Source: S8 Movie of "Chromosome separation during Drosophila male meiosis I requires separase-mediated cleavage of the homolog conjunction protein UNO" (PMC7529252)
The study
The authors examine how homologous chromosomes are held together and then separated in meiosis I of Drosophila melanogaster males, which lack crossovers. They study the protein UNO and a sequence in it resembling the consensus site for the protease separase.

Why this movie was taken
It shows a second example spermatocyte, in live culture, expressing UNOnc-EGFP (two point mutations in that motif, E130A and R133A) instead of endogenous UNO, in a uno null mutant. Magenta: His2Av-mRFP, chromatin. Green: UNOnc-EGFP. Spinning disc, 60x, maximum intensity projection, drift-corrected. The caption refers to the S6 Movie legend for imaging and processing, but S7 is probably meant: 45 sections 500 nm apart, every 45 s. The same sequence then plays three times: green set to avoid saturating the brightest signal; green raised to reveal weak signals; raised green alone in grey. The printed clock (h:min:s) runs 0:00:00 to 1:30:00, apparently restarting each time. Scale bar 2 µm.

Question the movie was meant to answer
How do the chromosomes and the tagged protein behave during meiosis I when this motif is mutated?

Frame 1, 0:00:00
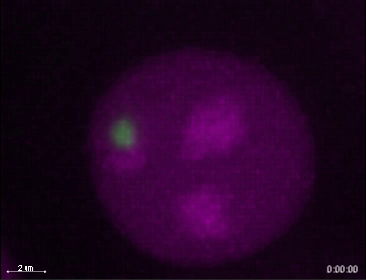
This is the nucleus of a Drosophila primary spermatocyte, which must hold homologous chromosomes together through prophase I without crossovers or a synaptonemal complex. From other work, male flies instead use an alternative conjunction system that includes MNM, SNM and UNO, with TEF needed for the autosomes. It links the autosomal homologs, and links X to Y through their rDNA repeats. Bivalents can then come under spindle tension from opposite poles, and the linkage must be removed at anaphase I so homologs can part. Separase is the protease that cuts cohesin's kleisin subunit. If it also removes conjunction by cutting UNO, then UNOnc, the only UNO here, should persist and keep homologs joined while the spindle pulls on them.

The cell is still in late prophase I, before nuclear envelope breakdown. Unincorporated His2Av-mRFP fills a round nucleus about 12 µm across and stops sharply at its edge, so the envelope still retains it. Chromatin lies in three separate, diffuse territories, not yet fully condensed: two large ones, probably the major autosomal bivalents, and a smaller one near the envelope, probably X-Y. UNOnc-EGFP concentrates in one body about 1.5 µm across beside that smaller territory, probably in the nucleolus with the rDNA. So the mutant protein still accumulates locally. Weaker autosomal foci could be missed at this low display setting.

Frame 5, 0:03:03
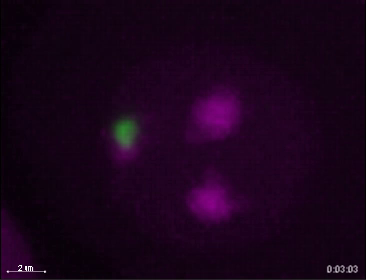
The spermatocyte enters prometaphase I: its nuclear envelope loses its barrier function, a step driven by Cdk1–cyclin B in other cells. Unincorporated His2Av-mRFP stays in the nucleus for roughly the first minute and a half, then falls steeply, leaving only a faint round ghost by 3:03. Bleaching is unlikely, because the neighbouring nucleus at the edge of the field keeps its signal. The histone is probably escaping into the much larger cytoplasm. The ghost may reflect slow mixing or the membranes that, in other work, persist around fly spermatocyte spindles.

The three chromatin masses meanwhile become smaller, denser and brighter, as condensation packs each bivalent, but they remain far apart, not yet gathered by a spindle. UNOnc-EGFP does not leave with the soluble histone. It stays in one compact, somewhat brighter body, now overlapping the probable X-Y chromatin more closely, which suggests that it is bound there rather than freely diffusing. Retention here does not yet test separase resistance, since separase normally acts only at anaphase onset.

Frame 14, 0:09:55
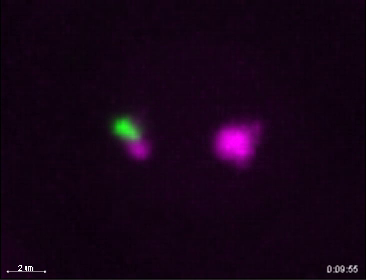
The spermatocyte is now moving its condensed bivalents, probably because kinetochores have begun to engage spindle microtubules, though the spindle is unlabelled. The two large, probably autosomal bivalents stay about 4–5 µm apart until roughly 5:20. They then close to about 2 µm, centre to centre, in a minute and a half, lie side by side from 6:52 to 8:23, and overlap into one mass in projection by 9:55. This is probably gathering within the spindle rather than fusion, since each stays intact on the way and they may simply overlap in depth. Their rising His2Av-mRFP brightness fits continuing compaction.

The probable X-Y bivalent remains about 5 µm away, so congression is incomplete. Its chromatin swings around the UNOnc-EGFP body, from one side to another, overlapping it at 9:09 and lying beside it at 9:55. That suggests a bivalent tumbling or reorienting before stable attachment to opposite poles. UNOnc-EGFP brightens and stays with this chromatin throughout, probably reflecting compaction, perhaps also a change in depth. No homologs have separated, so separase resistance is still untested.

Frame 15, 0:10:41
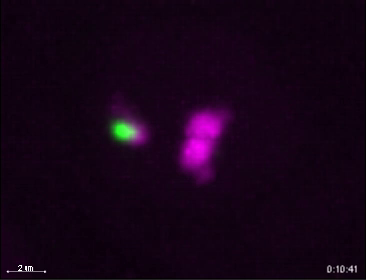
The spermatocyte continues to gather its chromosomes in prometaphase I. In about 46 s the probable autosomal chromatin moves roughly 1.8 µm toward the probable X-Y bivalent and cuts the gap from about 5 to 4 µm. That is faster than the earlier convergence and is probably driven by microtubules acting on kinetochores.

The single autosomal mass now resolves into two abutting lobes with a thin cleft between them, which supports overlap in depth rather than fusion. Most simply, these are the two bivalents turned side by side. Opposed pulling on homologs could also make two lobes, and the fainter chromatin at each outer end might be arms or pericentromeric regions under tension. Nothing yet indicates anaphase.

The UNOnc-EGFP body becomes rounder and overlaps its chromatin more, with fainter His2Av-mRFP on another side, as if the X-Y bivalent is still reorienting around a persistent linkage. No UNOnc-EGFP shows on the autosomes, but this display setting could hide weak foci.

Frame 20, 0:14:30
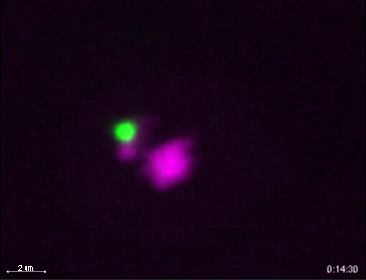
The spermatocyte is still in prometaphase I, and its bivalents are being moved back and forth, probably by kinetochores that attach to spindle microtubules, lose them and reattach. The autosomal chromatin closes on the UNOnc-EGFP body from about 4.3 to 3 µm by 12:12, backs off to nearly 4 µm, then returns to about 3 µm at 14:30. Its two lobes rotate, split by a clear cleft at 12:12 and 13:44 but merged at 12:58 and 14:30. Such reversible separation fits two bivalents turning past each other better than homologs coming apart.

The brighter part of the probable X-Y chromatin swings more than 90° around UNOnc-EGFP, reaching about 1.5 µm from it at 13:44 before drawing back. Fainter chromatin stays on another side, perhaps the partner chromosome or an arm. This behaves like a flexible bivalent, perhaps briefly stretched, whose linkage holds. The compact, rounder UNOnc-EGFP body persists, but without anaphase this says nothing about separase.

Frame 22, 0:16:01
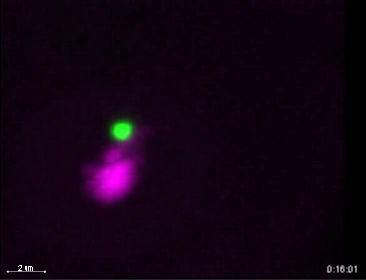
The spermatocyte brings all its bivalents into one cluster for the first time, though it is still in prometaphase I. The autosomal chromatin swings about 60° around the UNOnc-EGFP body, moving nearly 3 µm relative to it in 91 s. It draws to about 2.3 µm from the body by 15:15, then ends near 2.5 µm, so most of this motion is sideways rather than direct approach. Because drift correction shifted the field by about 1 µm at the end, the X-Y bivalent may have moved too, the two sliding past each other, probably as kinetochores on each follow microtubules.

The brighter probable X-Y chromatin now sits between UNOnc-EGFP and the autosomes, touching the latter in projection, although depth overlap is possible. Its distance from UNOnc-EGFP grows modestly, from about 1.1 to 1.4 µm, with faint chromatin still bridging them and more on the far side. That could be mild stretching or rotation. UNOnc-EGFP remains compact, and homologs have not visibly separated.

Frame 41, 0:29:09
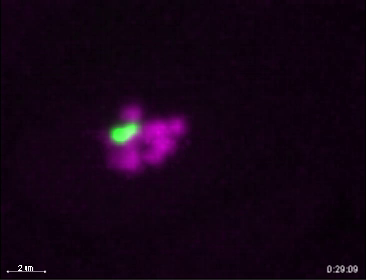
The spermatocyte brings its bivalents under spindle pull and, in the last two minutes, appears to start anaphase I. A faint His2Av-mRFP haze around the chromosomes, probably the membrane-bound spindle region, lengthens to about 12.5 by 7 µm, which gives a likely spindle axis. The brighter probable X-Y chromatin moves from the autosome-facing side of UNOnc-EGFP to its flank by about 17 min, stays there about five minutes, crosses over it near 22:28 and settles on the far side by 25:08. This supports rotation as the reason for its earlier displacement.

UNOnc-EGFP stays compact and round until about 24 min, then becomes oval along the haze's long axis, reaching about 1.6 by 0.9 µm at 29:09. X and Y are thus probably being pulled toward opposite poles while their linkage stretches but holds, though the body could also be turning edge-on. A second chromatin lobe lies opposite the far one, about 2.3 µm from it, and could be the partner sex chromosome or autosomal.

Between 27:09 and 29:09 the autosomal chromatin, until then lying across the haze, shifts beside UNOnc-EGFP, loosens into knobs and turns its long axis along the spindle. In companion recordings of cleavable UNO-EGFP, homologs part at 25–27 min and the X-Y signal vanishes within about three minutes. Here, at a similar stage, UNOnc-EGFP has not dimmed.

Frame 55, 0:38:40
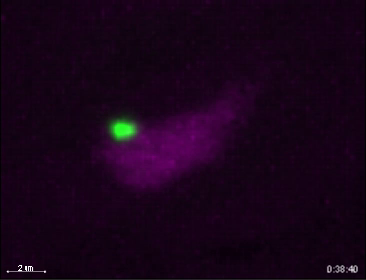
The spermatocyte attempts anaphase I but does not send its homologs to two poles. Between about 29 and 31 min the autosomal chromatin, still condensed, lengthens from about 4.5 to over 6 µm along the likely spindle axis, as a coarse, knobbly network. No group detaches, as expected if kinetochores pull on homologs that remain linked. The chromatin then decondenses: by 33:50 it has lost most texture and about half its peak His2Av-mRFP brightness, while its total signal does not fall, so bleaching is not the cause. The same mass reaches about 8 µm by 36–38 min, with a tapering end that suggests stretching along the spindle or shaping by a re-forming nucleus. Falling Cdk1 activity probably drives the decondensation.

UNOnc-EGFP persists through this change at nearly unchanged total brightness. The small chromatin lobe beyond it folds back over the body by 30:29 and is no longer distinct by 32:30, while the body shortens to about 1.3 µm, as if opposing pull has eased. In the companion recordings, cleavable UNO-EGFP is gone by about 28 min. This fits uncut UNO keeping homologs joined after separase activation. Separase is not visualized, however, so exit without its activation remains possible, and weak autosomal UNOnc could still be hidden.

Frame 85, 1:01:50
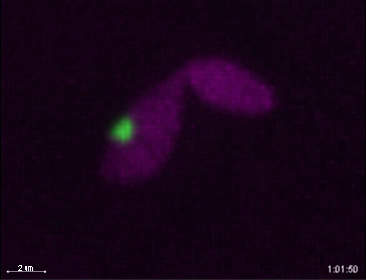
The spermatocyte's decondensed, unseparated chromatin takes on a two-lobed form. The mass is still one continuous body at 46:23, bends by 50:15, lengthens over the next few minutes, and by 54:06 has two smooth lobes about 11–12 µm long in all, joined by a neck about 1 µm wide that persists at 1:01:50. The smooth outlines suggest envelopes re-forming around each lobe. A cleavage furrow squeezing the chromatin is one possible cause, but the faint cytoplasmic background shows no indentation beside the neck, whereas such notches flank the chromatin bridge in the companion separase-depleted cell. Late spindle elongation pulling on the two ends, or a self-shaping, lobed nucleus, could make the neck instead. In other work, cytokinesis after separase depletion is irregular, either cutting through the chromatin or leaving it all in one cell (PMC4847790).

Failed separation still looks right: chromatin ends up on two sides, but late and still connected, as a chromatin bridge rather than by a clean anaphase.

UNOnc-EGFP stays as one body at the edge of one lobe, with no second body at this setting. It dims slowly, which fits bleaching or gradual loss rather than abrupt cleavage. Its survival long after chromatin decondensed strengthens the case for separase resistance.

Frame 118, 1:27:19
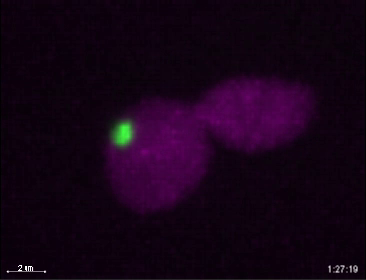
The spermatocyte is rebuilding interphase-like nuclei around chromatin that it still has not visibly parted. The lobe carrying UNOnc-EGFP widens steadily from about 3 to 5 µm, and the other from about 2.5 to 3.7 µm. His2Av-mRFP stays about as bright while both lobes swell, so its total rises by more than half. The lobes therefore probably gain protein through restored nuclear import, which supports re-formed envelopes. Some widening could be rounding or rotation. The chromatin stays diffuse, with no condensation for meiosis II.

The lobes still meet at a waist that is continuous at 1:27:19 and somewhat wider than at 1:01:50, so nothing is seen to cut through it. Trapped chromatin could bridge them, though two nuclei pressed together would look similar.

UNOnc-EGFP remains one compact body at the edge of the same lobe and brightens by about 1:14. My earlier reading of its dimming as bleaching or loss was therefore too simple: depth or orientation probably contributed, although re-import could now add protein. Its persistence in a re-formed nucleus fits resistance to separase, without showing that separase was active.

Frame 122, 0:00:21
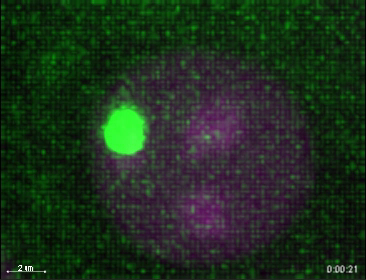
The spermatocyte reaches the end of its record without resolving its chromatin: through 1:29:38 the two lobes still meet at the waist, diffuse and much the same size, and UNOnc-EGFP stays one body on the same lobe. Its linkage material has thus outlasted nuclear re-formation, with no visible start of meiosis II.

The record then restarts in late prophase I, so the round nucleus is the same cell replayed, not a new response, with UNOnc-EGFP raised to reveal weak pools. The sex-chromosome body is saturated, so its larger size is not growth. A small focus, perhaps a cluster, now shows over one large autosomal territory, with fainter specks over the other. These could be autosomal conjunction sites, which in other work hold far less of these proteins than the X-Y pair. Speckle elsewhere is nearly as bright, so only foci that follow the chromatin as it condenses will be convincing. The weak signal outside the nucleus may be autofluorescence or unbound protein.

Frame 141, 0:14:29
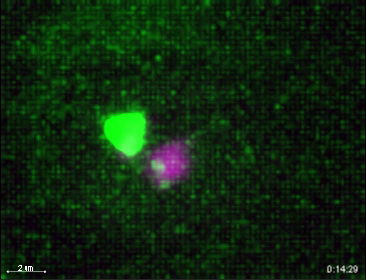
The spermatocyte carries a small UNOnc-EGFP pool on its autosomes into prometaphase I, alongside the large X-Y pool. In this replay, a focus stays with one large autosomal bivalent as it condenses and moves, from before envelope breakdown through 7:03, while the other bivalent has fainter specks. By 10:02 clear signal lies on the clustered autosomes' side away from the X-Y body. At 14:29 there are two foci about 1 µm apart, nearer that body. This corrects my earlier note that saw none: the display hid them.

Following the chromatin makes these probable autosomal conjunction sites rather than speckle, perhaps one per bivalent. The tiny fourth chromosomes could contribute at the edges. Their shifting positions, and weak signal at 12:15, fit bivalents turning in depth as kinetochores reorient.

The saturated X-Y body now tapers toward its chromatin, perhaps weaker linkage material drawn out by pulling, though overlap could contribute. Autosomal resistance to separase remains untested until these foci reach anaphase.

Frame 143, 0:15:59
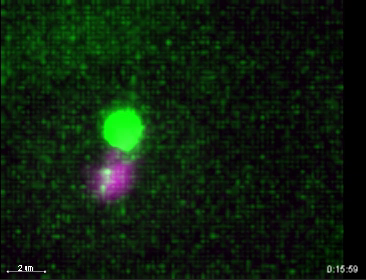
The spermatocyte moves its autosomes and their UNOnc-EGFP foci together, which strengthens the reading that the foci are chromatin-bound conjunction sites. While the autosomal mass makes the roughly 60° swing around the X-Y body already seen in the first playback, both foci stay on it. Their spacing remains about 0.8–1 µm, and the line joining them turns about 30° in the same direction, as expected if the bivalents turn as a group. Background speckle would not track this motion. One focus per large bivalent still seems likely, though two sites on one bivalent would look similar. The foci look sharper by 15:59, probably because of orientation or depth rather than new protein.

The X-Y body's taper shortens and it becomes rounder, so any stretching I suggested was mild and reversible; turning or overlap with its own chromatin is as likely. Faint chromatin, with weak specks beside it, bridges the X-Y body and autosomes in projection. Homologs have not visibly separated, so separase resistance is still untested.

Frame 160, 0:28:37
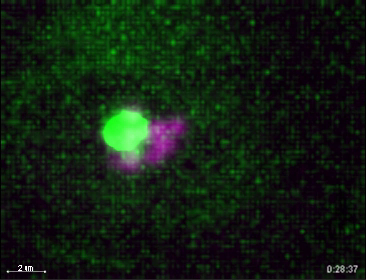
The spermatocyte keeps its autosomal conjunction material through metaphase and into an apparent anaphase I onset, when it rearranges its chromosomes sharply in the last two minutes or so. At least one autosomal UNOnc-EGFP focus rides with the chromatin through 27:08. The earlier pair has become one dominant focus by 24:10, perhaps two sites aligned in depth.

Most of the autosomal chromatin then swings from one side of the X-Y body to another, through roughly 75°, toward the likely spindle axis. The focus travels with it, still clear but only about 2 µm from the centre of the X-Y body at 27:53. At 28:37 no separate bright focus remains, only weak signal leading from the X-Y body to a small chromatin lobe. The focus has most likely moved into the glare of the saturated body, since gradual bleaching would not remove it between two readings; dispersal or loss cannot yet be excluded.

That lobe might thus be a displaced autosomal bivalent rather than a partner sex chromosome. Alternatively, the weak signal is X-Y linkage material drawn out by opposing pull. The large X-Y pool persists, but autosomal resistance to separase cannot be judged until the focus is traced.

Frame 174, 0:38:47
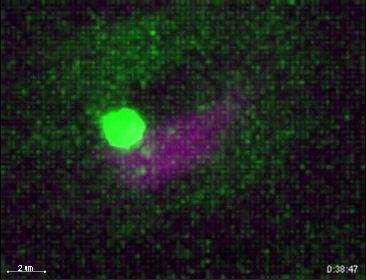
The spermatocyte keeps its autosomal conjunction material through the attempted anaphase and as it leaves meiosis I. A UNOnc-EGFP focus reappears at 29:22 beside the small lobe, about 1.6 µm from the centre of the X-Y body, and stays with that chromatin as it merges with the autosomes at 30:07. It is bright by 30:51, and a pair is resolved by 33:05. The earlier focus was therefore hidden rather than lost, and the lobe is more likely autosomal than the partner sex chromosome. The X-Y body's own elongation along the spindle axis remains the better evidence for X-Y tension at 29:09.

The focus persists while the chromatin stretches without parting. As the chromatin then decondenses and draws out away from the X-Y body, both foci stay near that body, about 1–1.2 µm apart, close to their prometaphase spacing. One linkage site per large bivalent remains plausible, with neither visibly pulled in two. Their survival extends the case for separase resistance to the autosomes, though separase activation is still inferred. By 38:47 they are fainter, perhaps from bleaching, depth or gradual loss, while the X-Y pool remains saturated and could hide partial loss.

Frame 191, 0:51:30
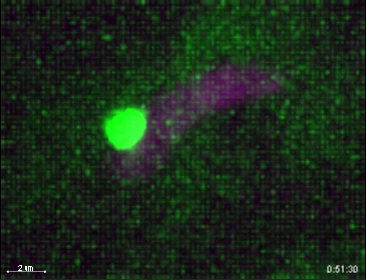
The spermatocyte does not stretch its unseparated chromatin steadily as it exits meiosis I. The thin tip present at 38:47 draws in or fades, leaving a mass about 8 µm long around 43–47 min, so the earlier taper need not have been sustained spindle pulling. The mass then lengthens mainly after 49:15, reaching over 10 µm at 51:30 as it bends. His2Av-mRFP is now denser in the far end and thinner toward the X-Y body, an early stage of the two-lobed form already seen. Late spindle elongation or an ingressing furrow could do this, but neither is labelled.

Weak UNOnc-EGFP foci, barely above speckle, come and go. A likely pair about 1 µm apart at 49:15, and another at 51:30, lies in the chromatin between X-Y body and far lobe. If these are the same autosomal sites, conjunction material remains in the stretch joining the ends, as uncut UNO would predict. The saturated X-Y body stays single.

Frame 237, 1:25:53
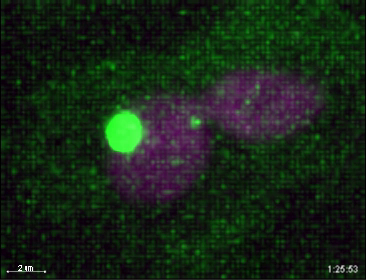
The spermatocyte completes its two-lobed nuclear form while keeping its X-Y linkage material entirely on one side. By 57:29 the chromatin has a narrow waist, and afterwards both lobes swell and stay diffuse, as in the first playback. Even at this raised display, the far lobe shows no second large UNOnc-EGFP body. The single body was therefore not shared out, and X and Y probably remain together, though neither is labelled directly.

Weak foci remain. One lies in the far lobe at 57:29, one at or beside the waist at 1:02:42 and 1:08:41, and two about 1.4 µm apart in the X-Y lobe at 1:14:40. A bright one sits near the waist at 1:25:53. Gaps and speckle prevent tracing them as one pair, but persisting autosomal UNOnc would fit uncut linkages in unparted chromatin. The X-Y body's saturated outline shrinks by about a tenth in area, as slow bleaching or compaction would produce. The lobes show no diffuse UNOnc-EGFP enrichment, which weakens my suggestion that re-import brightened it.

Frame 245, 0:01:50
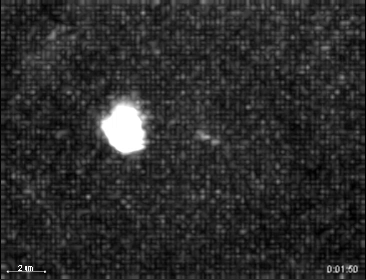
The spermatocyte ends the second playback with two small UNOnc-EGFP foci in the lobe carrying X-Y, so probable autosomal conjunction material survives to the end of the record. The foci move between readings: one is drawn out at the waist at 1:26:38, but by 1:28:07 two lie inside the lobe. If they are the same pair, their spacing falls from about 3 to 0.8 µm by 1:29:37. Such mobility suggests loosely held sites on decondensed chromatin, or material that has come free of it. This weakens my suggestion that the bright focus near the waist marked linkage joining the lobes. No comparably clear focus persists in the far lobe.

The record then restarts near envelope breakdown, showing UNOnc-EGFP alone. By 0:01:50 a faint double focus, its parts about 0.7 µm apart, lies some 4 µm from the saturated X-Y body, probably the autosomal site traced before. No round nuclear haze is evident, so most detectable UNOnc is probably already concentrated at conjunction sites. The X-Y body is more angular here than at the end, perhaps because its rDNA linkage later compacts.

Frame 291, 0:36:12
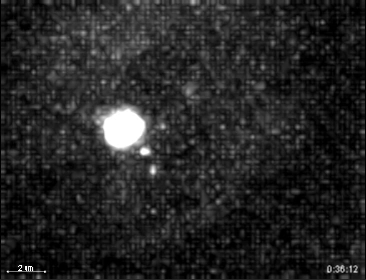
The spermatocyte keeps both its X-Y and its probable autosomal UNOnc pools from prometaphase into meiotic exit, and this replay shows it without chromatin in the way. At 25:00 one bright focus lies about 3.8 µm from the X-Y body, with only weak specks beyond it. By 30:13 the clearest signal is a blurred patch less than 2 µm from that body, as expected when the autosomes swing around it. By 36:12, when the chromatin has already decondensed, two sharp foci stand about 1.1 µm apart. They are brighter than at 1:50, so no abrupt loss has occurred, as would be expected if separase were active but could not cut UNOnc. The brightening is more likely concentration or focus than new protein. The foci are slightly elongated in different directions, giving no sign of a shared pull, though they are near the resolution limit.

The X-Y body looks smooth and round at 25:00, but its saturated outline cannot show its shape well. In the first playback's lower display it had compacted to a round body by about 14 min, then was drawn out along the likely spindle axis from 25 to 31 min. Early compaction followed by a passing stretch therefore fits better than a body that simply rounds up.

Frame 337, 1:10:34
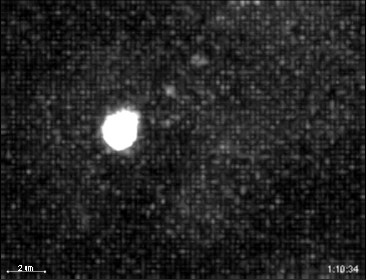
The spermatocyte keeps its X-Y linkage material in one piece through nuclear rebuilding, while its autosomal UNOnc becomes weak. The X-Y body never splits, and its saturated outline only narrows slightly, from about 2.1 to 1.9 µm. This fits slow bleaching or compaction, though saturation would hide moderate loss.

Of the two sharp autosomal foci, one bright focus remains until about 42 min, close beside the X-Y body, and it is blurred by 42:11. From about 46 min until roughly 1:07 only weak signal shows, but it recurs at nearly the same place, about 2 µm from the centre of the X-Y body, which suggests a persisting dim site rather than wandering specks. By 1:10:34 two diffuse spots lie about 3.3 and 5.5 µm away, roughly 2.2 µm apart. If these are the same sites, decondensed chromatin has carried them outward and apart, but with chromatin not displayed they cannot be placed in either lobe.

My statement that no abrupt loss occurred needs limiting to before about 42 min. The later drop could reflect dispersal, bleaching or slow release of autosomal protein, and comes well after chromatin had begun decondensing, so it does not resemble prompt anaphase cleavage.

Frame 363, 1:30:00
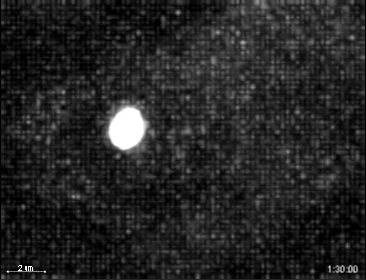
The spermatocyte ends its record with X-Y linkage material intact in one body and autosomal UNOnc at the edge of detection. The X-Y body stays single, ending smooth and oval at about 1.8 by 2.2 µm, though saturation still hides moderate loss.

The weak autosomal foci do not continue outward, which corrects my idea of sites carried steadily apart. By 1:13:34 two lie within 3 µm of the X-Y body, about 1.4 µm apart. A similar pair is faint at 1:23:17, between times showing one focus, and by 1:27:01 candidates are about 2.6 µm apart. Such back-and-forth suggests sites wandering with decondensed chromatin, not homologs being pulled apart. None is clear at 1:30:00, but the pair was seen shortly before, so limited detection or depth is likelier than abrupt loss.

Overall, the mutated motif lets UNO outlast meiosis I alongside failed chromosome separation, as expected if separase normally cuts there. Neither separase activity nor cleavage is seen directly.

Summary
Drosophila spermatocytes hold homologs together without crossovers, using conjunction proteins that include UNO; homologs must be released at anaphase I. At 0:00 the late-prophase nucleus holds three chromatin territories, a large UNOnc-EGFP body at the probable X-Y pair and weak foci on probable autosomes. Between about 1:30 and 3:00 nuclear His2Av-mRFP escapes, marking envelope breakdown. The bivalents condense, probably attach to the unlabelled spindle, and cluster by 16:01. At about 27–31 min the cell appears to attempt anaphase I: the X-Y body is drawn out and the autosomal chromatin turns and lengthens along the likely spindle axis, but no group separates. The chromatin decondenses by about 34 min, probably as Cdk1 activity falls, with X-Y and autosomal UNOnc still present. From about 49 min the mass lengthens and acquires a waist, without a visible furrow. The two lobes later swell like interphase nuclei while apparently still joined. The X-Y body stays single in one lobe to 1:30:00; autosomal foci become weak and intermittent.

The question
The movie answers this largely at the level of behaviour. With the motif mutated, UNOnc localizes to chromosomes, but homologs do not visibly part into two groups before decondensation (28–34 min). The X-Y UNOnc body persists undivided throughout, and two autosomal foci remain at 33:45 in the second playback and 36:12 in the third. In companion recordings of cleavable UNO-EGFP, homologs part at about 25–27 min and the X-Y signal vanishes within about three minutes. The stretched, later two-lobed chromatin resembles the bridged chromatin of the companion separase-depleted cell. This is what uncleavable UNO should produce if separase normally removes it; later work found that cutting an engineered UNO with another protease releases homologs (PMC9767379). This movie itself does not show cleavage or separase activity. Spindle and individual homologs are unlabelled, and saturation could hide partial loss of X-Y protein.

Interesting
1. The cell decondenses its chromatin about 30 minutes after envelope breakdown, close to the timing in companion cells with cleavable UNO, although homologs have not parted. Linked homologs under tension may satisfy the spindle checkpoint, so that exit proceeds without separation; separase depletion likewise leaves meiosis I timing largely unchanged (PMC4847790). The exit is fairly sure, the cause is not. Live cyclin B and securin reporters, timed against wild-type UNO-EGFP cells, would test it.

2. Unparted chromatin later gains a waist, with the whole X-Y body on one side. No indentation of the faint cytoplasmic background flanks it, and the waist later widens, so late spindle forces or a self-lobing nucleus are as likely as a furrow. I am moderately sure of the shape and unsure of the mechanism. Tubulin and membrane markers, with X and Y FISH, would distinguish these.

3. Autosomal foci weaken after about 42 min while the X-Y body barely changes. Autosomal UNO may be held less stably once chromatin decondenses, but bleaching, depth and noise could explain much of this. Photobleaching recovery, sparser imaging and a co-imaged SNM or MNM would help.

